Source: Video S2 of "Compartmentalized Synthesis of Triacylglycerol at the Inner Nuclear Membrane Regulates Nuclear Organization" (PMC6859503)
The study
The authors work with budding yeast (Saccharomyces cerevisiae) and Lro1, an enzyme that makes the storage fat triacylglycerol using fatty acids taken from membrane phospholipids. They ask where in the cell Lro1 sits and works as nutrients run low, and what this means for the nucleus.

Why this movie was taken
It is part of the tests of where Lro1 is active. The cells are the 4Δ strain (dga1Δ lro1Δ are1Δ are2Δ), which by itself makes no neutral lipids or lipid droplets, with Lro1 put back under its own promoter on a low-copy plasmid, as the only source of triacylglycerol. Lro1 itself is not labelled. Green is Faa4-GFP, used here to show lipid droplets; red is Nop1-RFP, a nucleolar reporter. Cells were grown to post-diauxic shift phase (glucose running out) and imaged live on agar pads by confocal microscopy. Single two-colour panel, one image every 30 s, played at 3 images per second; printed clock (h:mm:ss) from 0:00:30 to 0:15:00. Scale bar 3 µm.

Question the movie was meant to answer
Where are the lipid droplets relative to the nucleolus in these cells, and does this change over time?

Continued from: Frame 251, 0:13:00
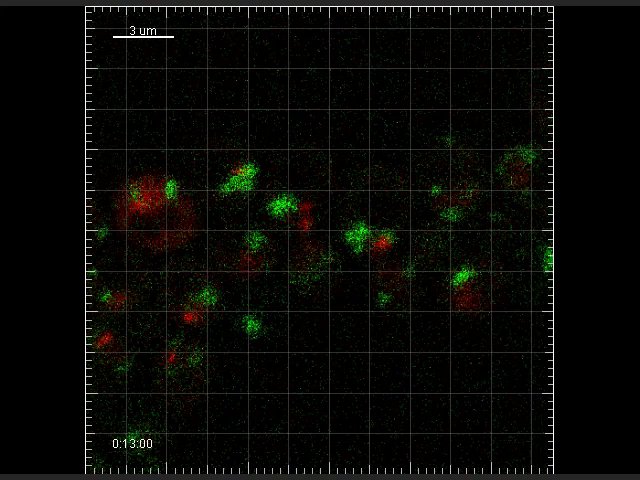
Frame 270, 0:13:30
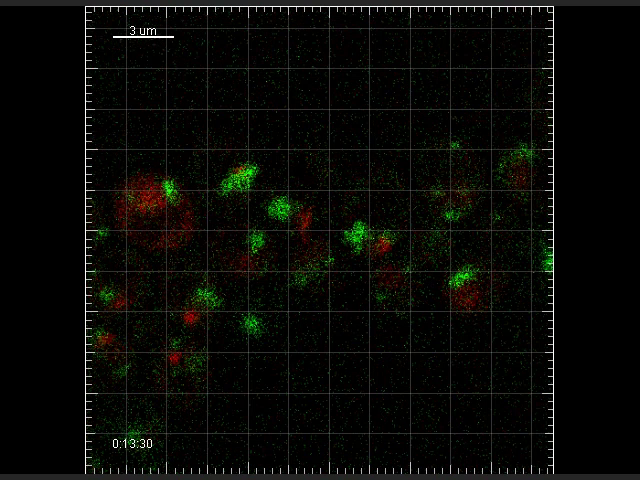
The two Nop1 lobes in the upper central cell merge into one elongated band within 30 s, which supports my earlier reading of a single folded or tilted nucleolus rather than a dividing one. Its Faa4 cluster rounds up and shifts about 0.2 µm, and a gap of nearly 0.5 µm now separates it from Nop1. In the smaller joined cell, the scattered droplets again form a slanting band, about 2 µm long, at the outer edge of the weak Nop1 haze, as expected if the nuclear envelope or adjoining ER keeps guiding them.

In the next central cell, the large cluster stays beside its nucleolus, while in the smaller cell joined to it a droplet group on the outer side of the haze dims, by dispersing or leaving focus. In a cell at the left edge, Faa4 signal shows more strongly against a nucleolus that had little beside it early on, so droplets have probably moved or rotated into view. In the large cell, Nop1's brighter region evens out and the smaller Faa4 patch fades again, a recurrent change that does not require fat breakdown.

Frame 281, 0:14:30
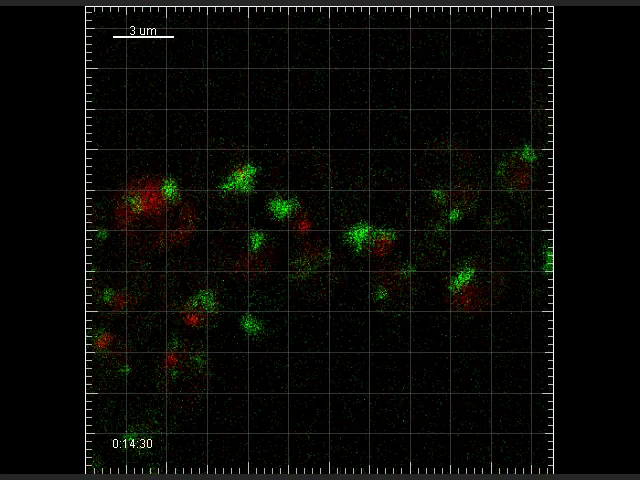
Most large droplet clusters still sit beside their nucleoli near the end of the movie, but in the upper central cell the pairing has loosened. There Nop1 shortens from a band to a compact spot by 0:14:00, probably as the nucleolus turns, leaving about 0.7 µm between it and the droplets. Over the next 30 s the Faa4 cluster widens toward it, but the gap does not close. The droplets and nucleolus may have moved apart along the envelope, or the connecting part of the nucleolus may lie out of focus. In the smaller joined cell, the droplets break into a patch and a separate spot, then line up again along the same edge.

In the next central cell, Faa4 signal now runs from the large cluster along the nucleolus's edge, as expected if droplets follow the nuclear envelope or adjoining ER. In the smaller cell joined to it, the droplet group that had dimmed returns as distinct spots, so its fat had not been consumed. Lower down, a cluster loosens but stays near its nucleolus. The uppermost right-hand arch contracts once more toward one end. Nucleolar and other perinuclear droplet positions therefore still coexist, without clear exchange between them.

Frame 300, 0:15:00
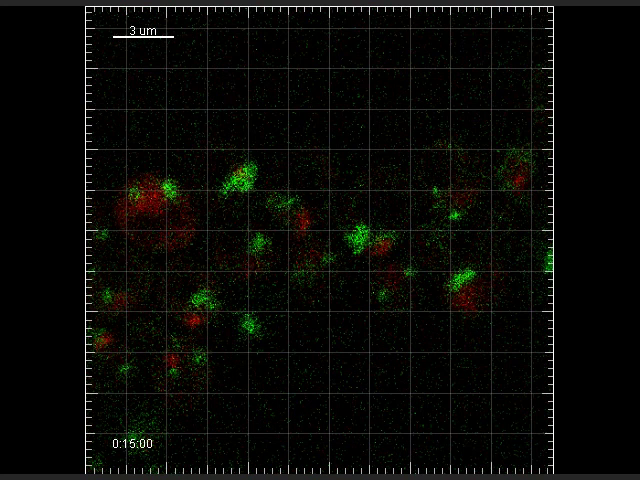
The upper central cell's large droplet cluster, steady for most of the movie, fades within 30 s to a thin, weak Faa4 band in much the same place. Nop1, still separated from it by about half a micrometre, stretches from a spot into a band about 1 µm long, so the nucleus has probably turned and carried most of the droplets out of focus. Droplet dispersal is possible too, but losing that much fat in 30 s is unlikely. My suggestion that large clusters are better anchored than small ones is therefore weaker.

In the next central cell, the large cluster rounds up and partly separates from the Faa4 signal along the nucleolus, while the droplet spots in its smaller joined cell remain. In the uppermost right-hand cell, the compact cluster gives way to a faint arch over a sharper Nop1 spot.

Over 15 min, many droplet groups thus stay beside nucleoli with shifting contact, while others recur beside weak nuclear Nop1 signal where no nucleolus is in focus. Attachment to the envelope and Lro1's own location remain inferred.

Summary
In starving yeast, Lro1 is the only source of triacylglycerol, made with fatty acids from membrane phospholipids. The fat collects in droplets that Faa4 can bind. The droplets were present at 0:00:30, so the movie shows where they sit rather than how they form.

Many cells kept a Faa4 cluster touching or close to the nucleolus for most of the 15 min. Contact was loose: in the upper central cell, cluster and nucleolus shifted together by 0:02:00, showed a gap at 0:02:30 that closed by 0:03:00, and lay about 0.5–0.7 µm apart in most images from 0:12:30. Other droplets lined up along weak nuclear Nop1 haze: in one right-hand cell as a band (0:00:30 to 0:07:30), and in the smaller cell joined to the upper central cell as recurring arcs (0:08:00, 0:09:00, 0:12:30, 0:13:30). The nuclear envelope or adjoining ER probably guides them. Many clusters shrank and returned within a minute or two, so regrouping, nuclear turning or focus explains these changes better than fat synthesis or breakdown. The large cluster that faded at 0:15:00 probably left focus. Total Nop1 signal fell steadily by about half while total Faa4 fell by little more than a tenth, so nucleolar dimming is probably mostly bleaching.

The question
Partly answered. Droplets often lie beside the nucleolus, and in several cells that proximity lasts most of the movie, as 0:00:30, 0:04:00, 0:07:30 and 0:11:30 show. It is not exclusive: at 0:04:00 and 0:07:30 one cell's droplet band is centred across the nuclear haze from its compact nucleolus, though its nearer end comes within about 0.5 µm of it. Clusters with no nucleolus in view, including the arcs in the smaller joined cell, cannot settle the point, because their nucleolus may be out of focus. Over time, contact and cluster shape fluctuate, without clear transfer between sites. The movie cannot prove membrane attachment, place droplets inside or outside the nucleus, or locate Lro1, because it has one focal plane, no membrane marker, unlabelled Lro1 and no comparison strain here. A three-dimensional view in the same study shows droplet groups at several depths around nucleoli, so one plane misses some.

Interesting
1. In the cell next to the large one, Faa4 signal about doubles between 0:00:30 and 0:13:00, and the diffuse-Nop1 cell on the right gains about 70%, while another right-hand cell loses nearly half. Droplets could be gathering, turning into the plane, or growing. The changes are clear but the cause is not; opposite trends in neighbours favour movement in depth. Z-stacks with a neutral-lipid dye, with and without active Lro1, would test this.

2. Two central nucleoli lie at a narrow junction with a smaller cell, probably a bud, that contains Nop1 haze and droplets about 3 µm away. In dividing yeast the nucleolus stays on the mother side for most of mitosis (PMC5558912), so each may be one nucleus reaching through the neck; two separate nuclei are equally possible. Each mother's large cluster also lies near a dark, vacuole-like area, and droplets are known to gather beside the nucleus–vacuole junction as glucose runs out (PMC4988446). The shared outline is fairly secure, the rest a guess. Nuclear-envelope, bud-neck and Nvj1 markers would test it.

3. In the large cell, Nop1 spreads over about 4 µm around a darker area throughout. Nop1 may have leaked into cytoplasm around a vacuole, through damage or overexpression. Confidence is low to moderate. Vacuole, nuclear-envelope and viability stains, plus Nop1 levels, would distinguish these.

